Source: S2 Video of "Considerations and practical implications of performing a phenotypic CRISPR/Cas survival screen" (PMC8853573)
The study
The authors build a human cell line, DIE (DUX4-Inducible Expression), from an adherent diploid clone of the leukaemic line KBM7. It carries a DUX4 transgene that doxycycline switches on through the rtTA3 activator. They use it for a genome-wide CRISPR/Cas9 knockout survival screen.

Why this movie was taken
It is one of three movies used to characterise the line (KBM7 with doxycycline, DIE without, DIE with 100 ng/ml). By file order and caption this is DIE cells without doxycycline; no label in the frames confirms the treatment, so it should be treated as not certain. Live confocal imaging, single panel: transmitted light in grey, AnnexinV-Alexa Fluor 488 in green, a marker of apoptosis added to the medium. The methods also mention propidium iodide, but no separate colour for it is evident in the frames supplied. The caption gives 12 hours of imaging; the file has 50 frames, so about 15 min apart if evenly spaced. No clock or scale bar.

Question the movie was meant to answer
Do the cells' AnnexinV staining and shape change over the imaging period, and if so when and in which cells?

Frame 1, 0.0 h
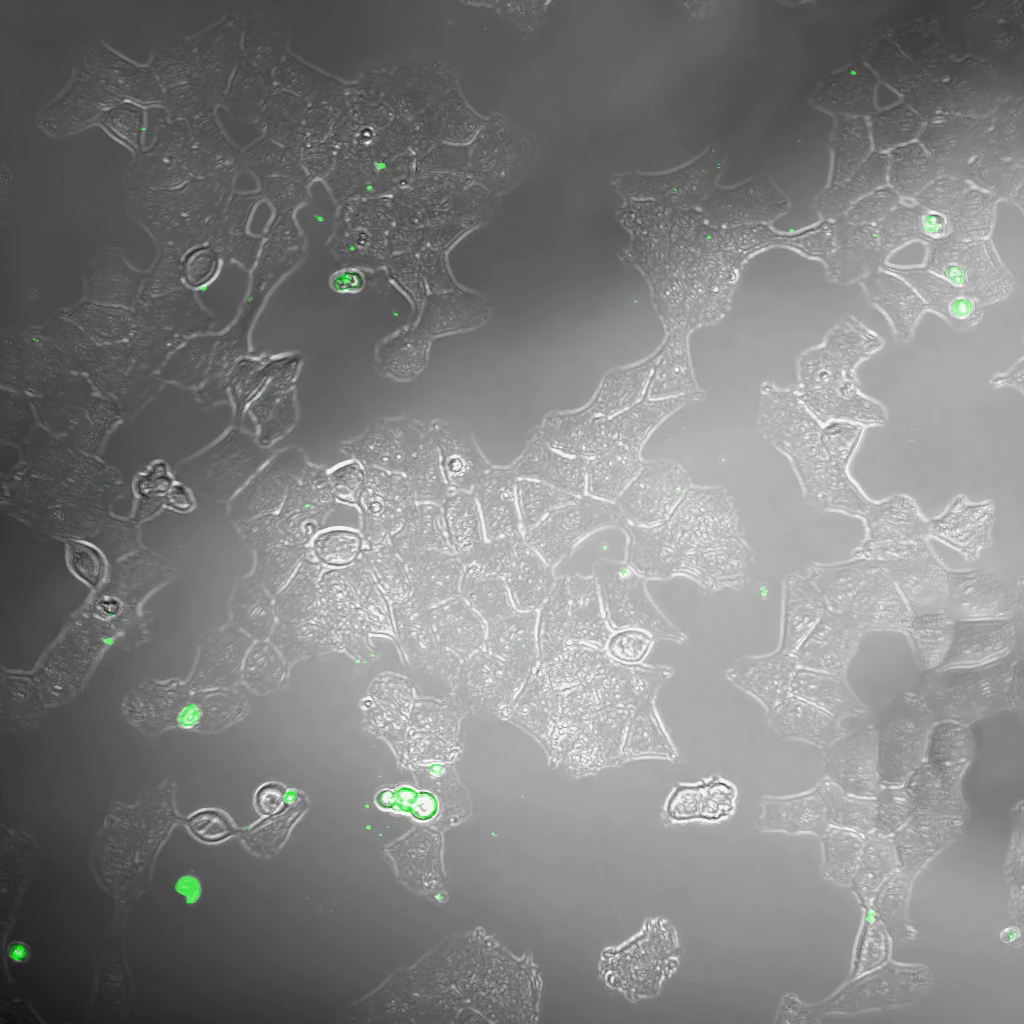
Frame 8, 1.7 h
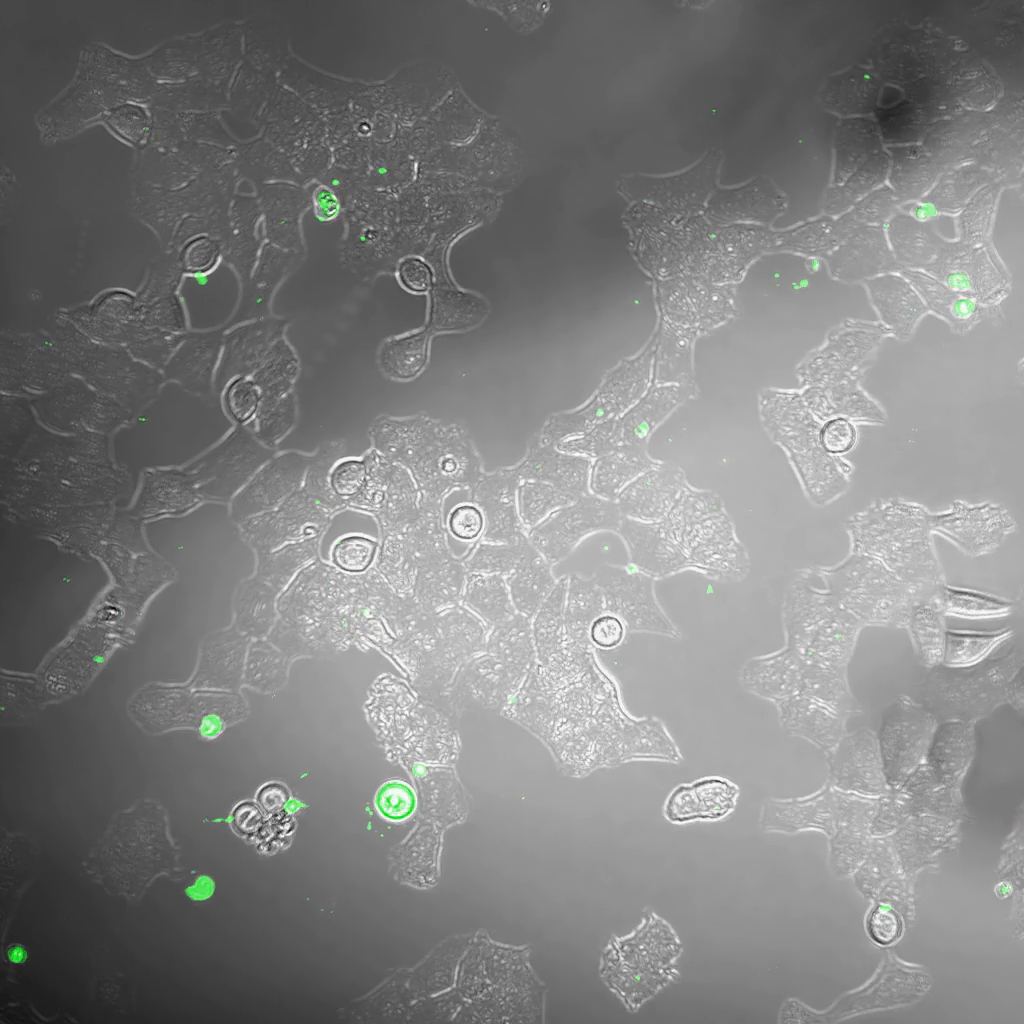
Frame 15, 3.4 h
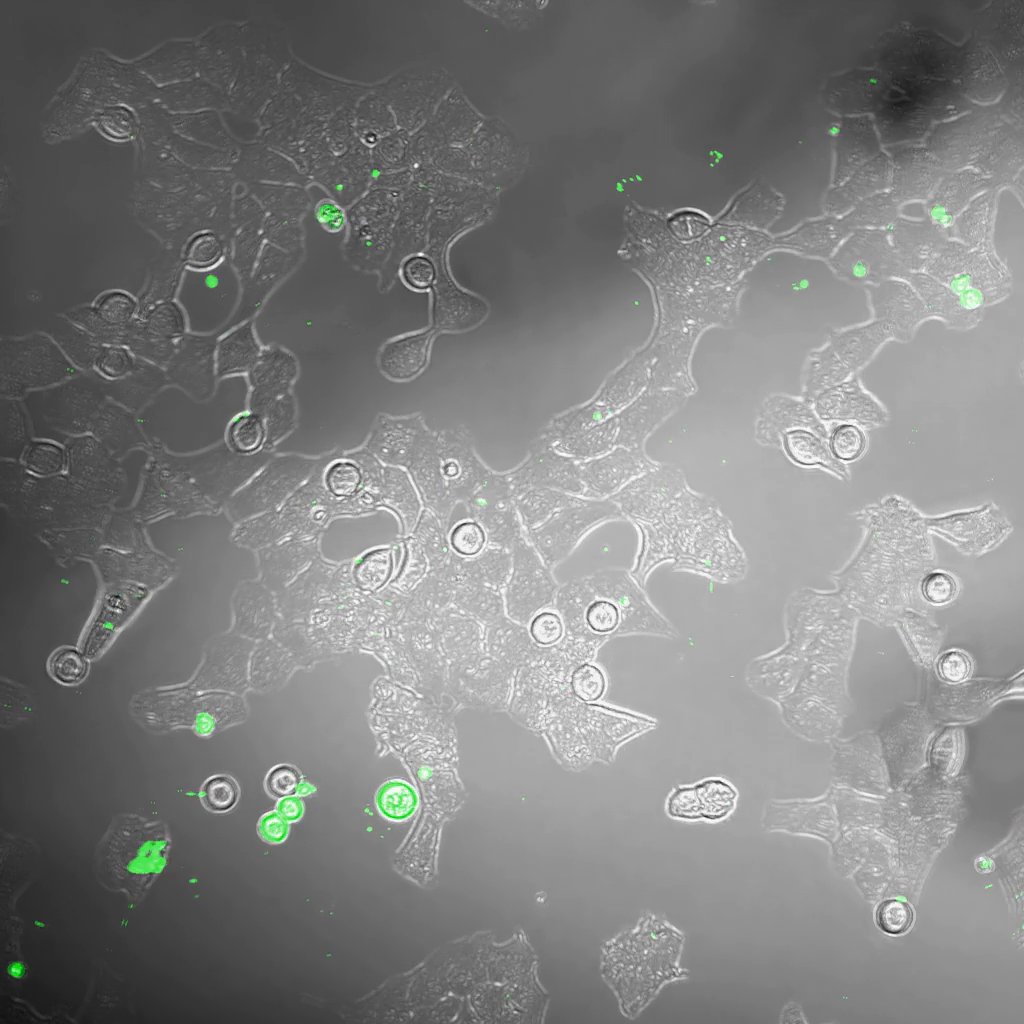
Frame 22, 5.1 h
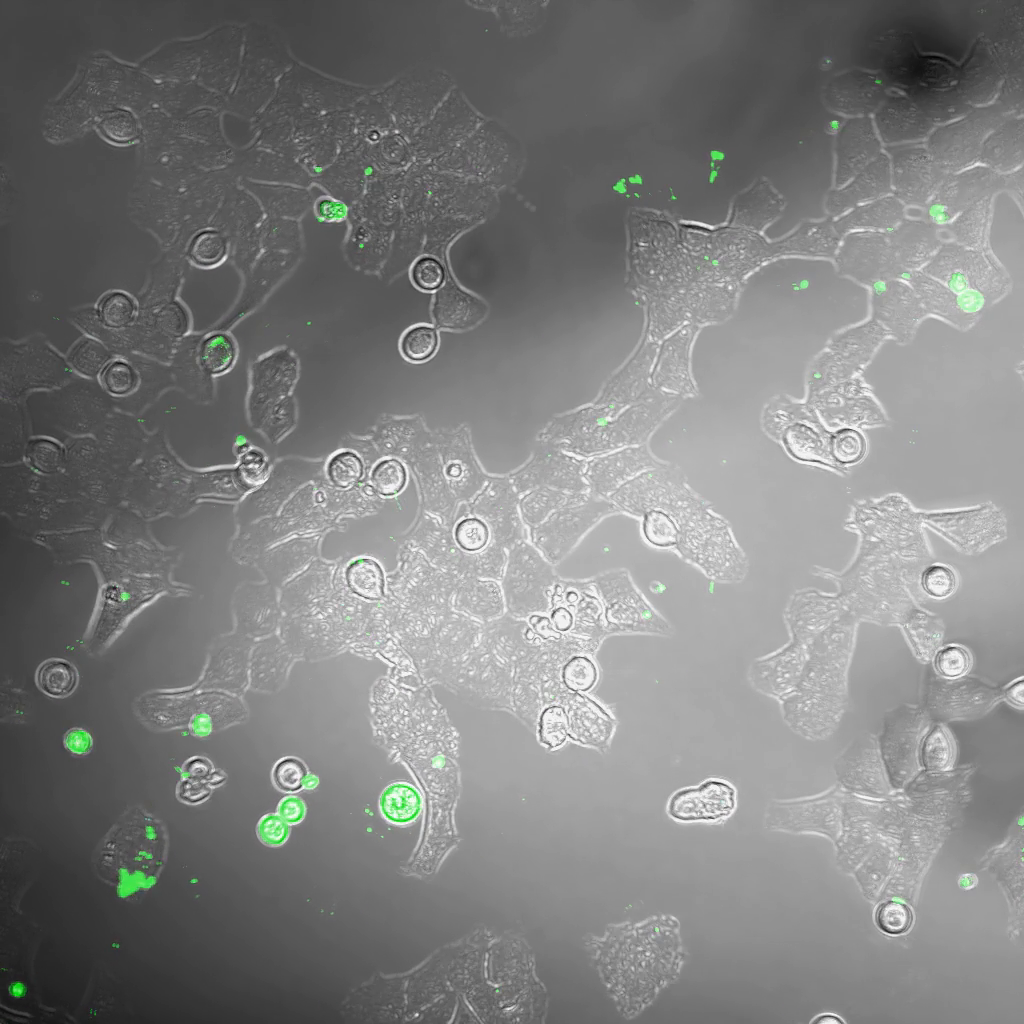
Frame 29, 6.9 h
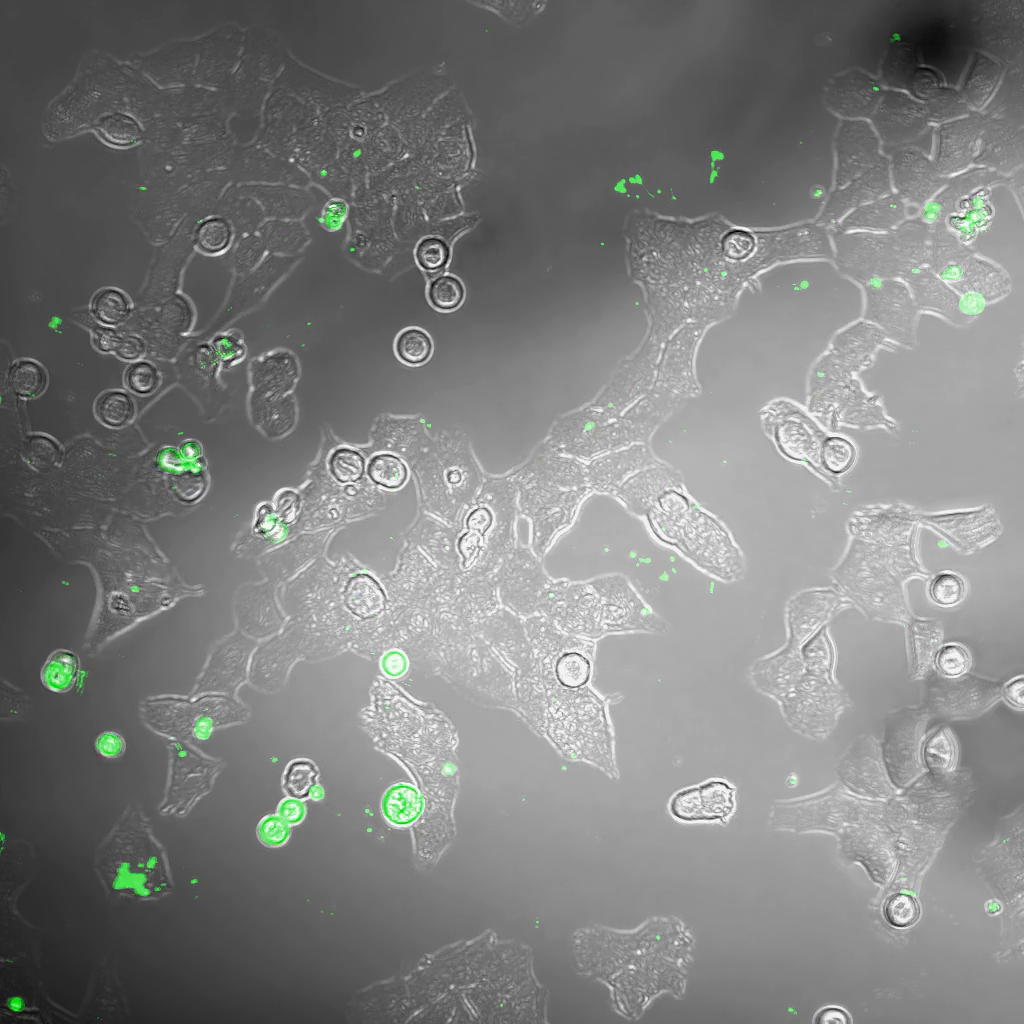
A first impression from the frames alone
AnnexinV-positive particle passes to a living neighbour, breaks into puncta and stays with that cell through rounding, blebbing and re-spreading. Frames: a particle sits under a lens-shaped cell from 0 to 2.9 h, is free in the gap at 3.4 h, and touches a contracting neighbour by 3.7-3.9 h. That neighbour rounds. The single bright patch (4.4 h) becomes several patches spread over the cell (5.1-6.4 h). The cell blebs at 6.9-7.3 h, then flattens by 7.6 h, and scattered puncta remain over the same patch to 12 h. Earlier notes called this adhering debris. Splitting and redistribution of the signal fits uptake and breakdown of an apoptotic fragment better, since epithelial-type cells are known to clear apoptotic bodies. If so, uptake happened around mitotic rounding, when endocytosis is usually thought to be reduced. Surface break-up of debris, or brief reversible phosphatidylserine exposure in a surviving cell, remain possible.

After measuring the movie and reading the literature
Dead-cell debris rides on a dividing cell
In one cell, a stained ball of probable dead-cell debris arrives just as the healthy cell rounds up to divide, breaks into specks, and stays with it through division, mostly with one daughter; whether the debris was swallowed or only stuck to the surface is not known.

What cannot be settled comes first. Whether the debris was swallowed needs a z-stack, a membrane marker or an acid-sensitive dye, and this one-plane movie has none. My substitute, the radial position of the stain, failed its control: a ring-stained cell also reads centre-heavy, because stain over the bright halo is under-counted.

What is seen is one event. A stained ball grows at the edge of a rounded cell for three hours, lets go, crosses a cell-free gap and meets a neighbour that is drawing in its edges. Within one frame of contact its outline is lost, and over the next hour it becomes scattered patches. Total signal varies about twofold without a sustained rise, whereas a nearby dying cell's stained area rises more than tenfold. The stain therefore came from outside and is not the recipient's own death signal. Its source cell was not seen.

The ending needs correcting. The 'blebbing and re-spreading' is a division: round for about two hours, two equal lobes at frame 28, brief blebbing, then spreading. Most visible stain goes with one lobe at frames 28 and 29 wherever the dividing line is set; frame 30 is uninformative. One skewed division does not show sorting.

Transfer itself is not unique. In the same movie a second body is met by a cell edge, moves with it, splits, and is kept for hours by a cell that does not divide. In the parental KBM7 movie about two corpses become granular masses over living cells, so DUX4 is probably not needed. Against this, another rounded cell here with a stained particle does not clearly take it up, and S3 gave no clear case. Only one transfer in three movies involved a dividing cell.

Uptake and surface smearing are about equally likely. Uptake fits long retention and movement with a cell edge. Smearing fits the weakly refractile ball, the immediate break-up, and the doubling of stained area in the second case. I put internalisation at about 50%, and before cytokinesis at about 30%.

The paper uses the movies only for AnnexinV staining, and the figures and supplements opened do not show debris fate. The nearest paper opened shows live fibroblasts engulfing dead peers and proliferating normally; division with ingested cargo is known in macrophage-like cells. What is left is the timing, at mitotic rounding, in one cell: a lead, and a modest one.

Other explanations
1. A soft ghost sticks to the surface and is smeared and torn by rounding, cortical flow and cytokinesis, without uptake (about 45%). FOR: little transmitted-light relief (SD 3-4 grey levels, similar to a nearby background patch at f16 and partly compression noise, against 26 for a dead cell); fast break-up; area doubling in the second case. AGAINST: break-up and long retention also in a cell that does not divide, and movement with a retracting edge.
2. Brief phosphatidylserine exposure by the recipient (about 3%). AGAINST: the particle visibly arrives and there is no sustained rise. FOR: a temporary 1.6-fold increase from f17 to f18.
3. The recipient is dying (about 3%). AGAINST: symmetric furrow, re-spreading, no whole-cell stain.
4. Debris only overlapping from above (about 3%). FOR: drifting stained ghosts are clear in S3. AGAINST: pieces stay with the recipient as it rounds, divides and spreads.
5. Drift, splice or compression (about 1%): drift negligible; specks are blocky from compression.

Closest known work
NEAREST: PMC6796833 (opened passages): live NIH3T3 cells engulf apoptotic, necroptotic and pyroptotic peers, and eaters proliferate normally. Same: dead material taken by ordinary cells that go on dividing. Differs: uptake shown there, not here; no timing relative to mitosis in the passages.
PMC6695441 (opened passages): 21 normal tissue cell lines take up dead cells; no match on mitosis or division.
PMC2535564 (opened passages): macrophage-like cells carry ingested beads or yeast through division; beads are shared by chance, yeast unequally when phagosomes fuse. One skewed division here is no evidence of sorting.
PMC5505699 (opened passages): in mitotic entosis the dividing cell is the one swallowed, the reverse.
PMC8085119 (opened passages) and PMC11390485 (opened passages): corpse clearance by neighbours, nothing on uptake in mitosis in the passages.
PMC3924242 (abstract only): clathrin-mediated endocytosis shut down in early mitosis; not a test of large-particle uptake.
LEFT AS NEW: only the timing, acquisition of a fragment at mitotic rounding, in 1 cell.

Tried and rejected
Radial stain test for inside versus outside: looked favourable, then failed its ring-cell control and is withdrawn. Partition at f30: flips with the dividing line, not used. Registration: drift negligible. Separate colour channels: compression texture only under the ball. Automated search for fragmenting bodies: flags only a late stage of the main event (f23), and misses its arrival and the lower-left case, so its negatives carry no weight; absence in S3 rests on inspection of samples. The S3 hit checked was floating debris. A second rounded cell with a stained particle (f12-26) does not clearly take it up: an encounter that goes against general capture by rounded cells.

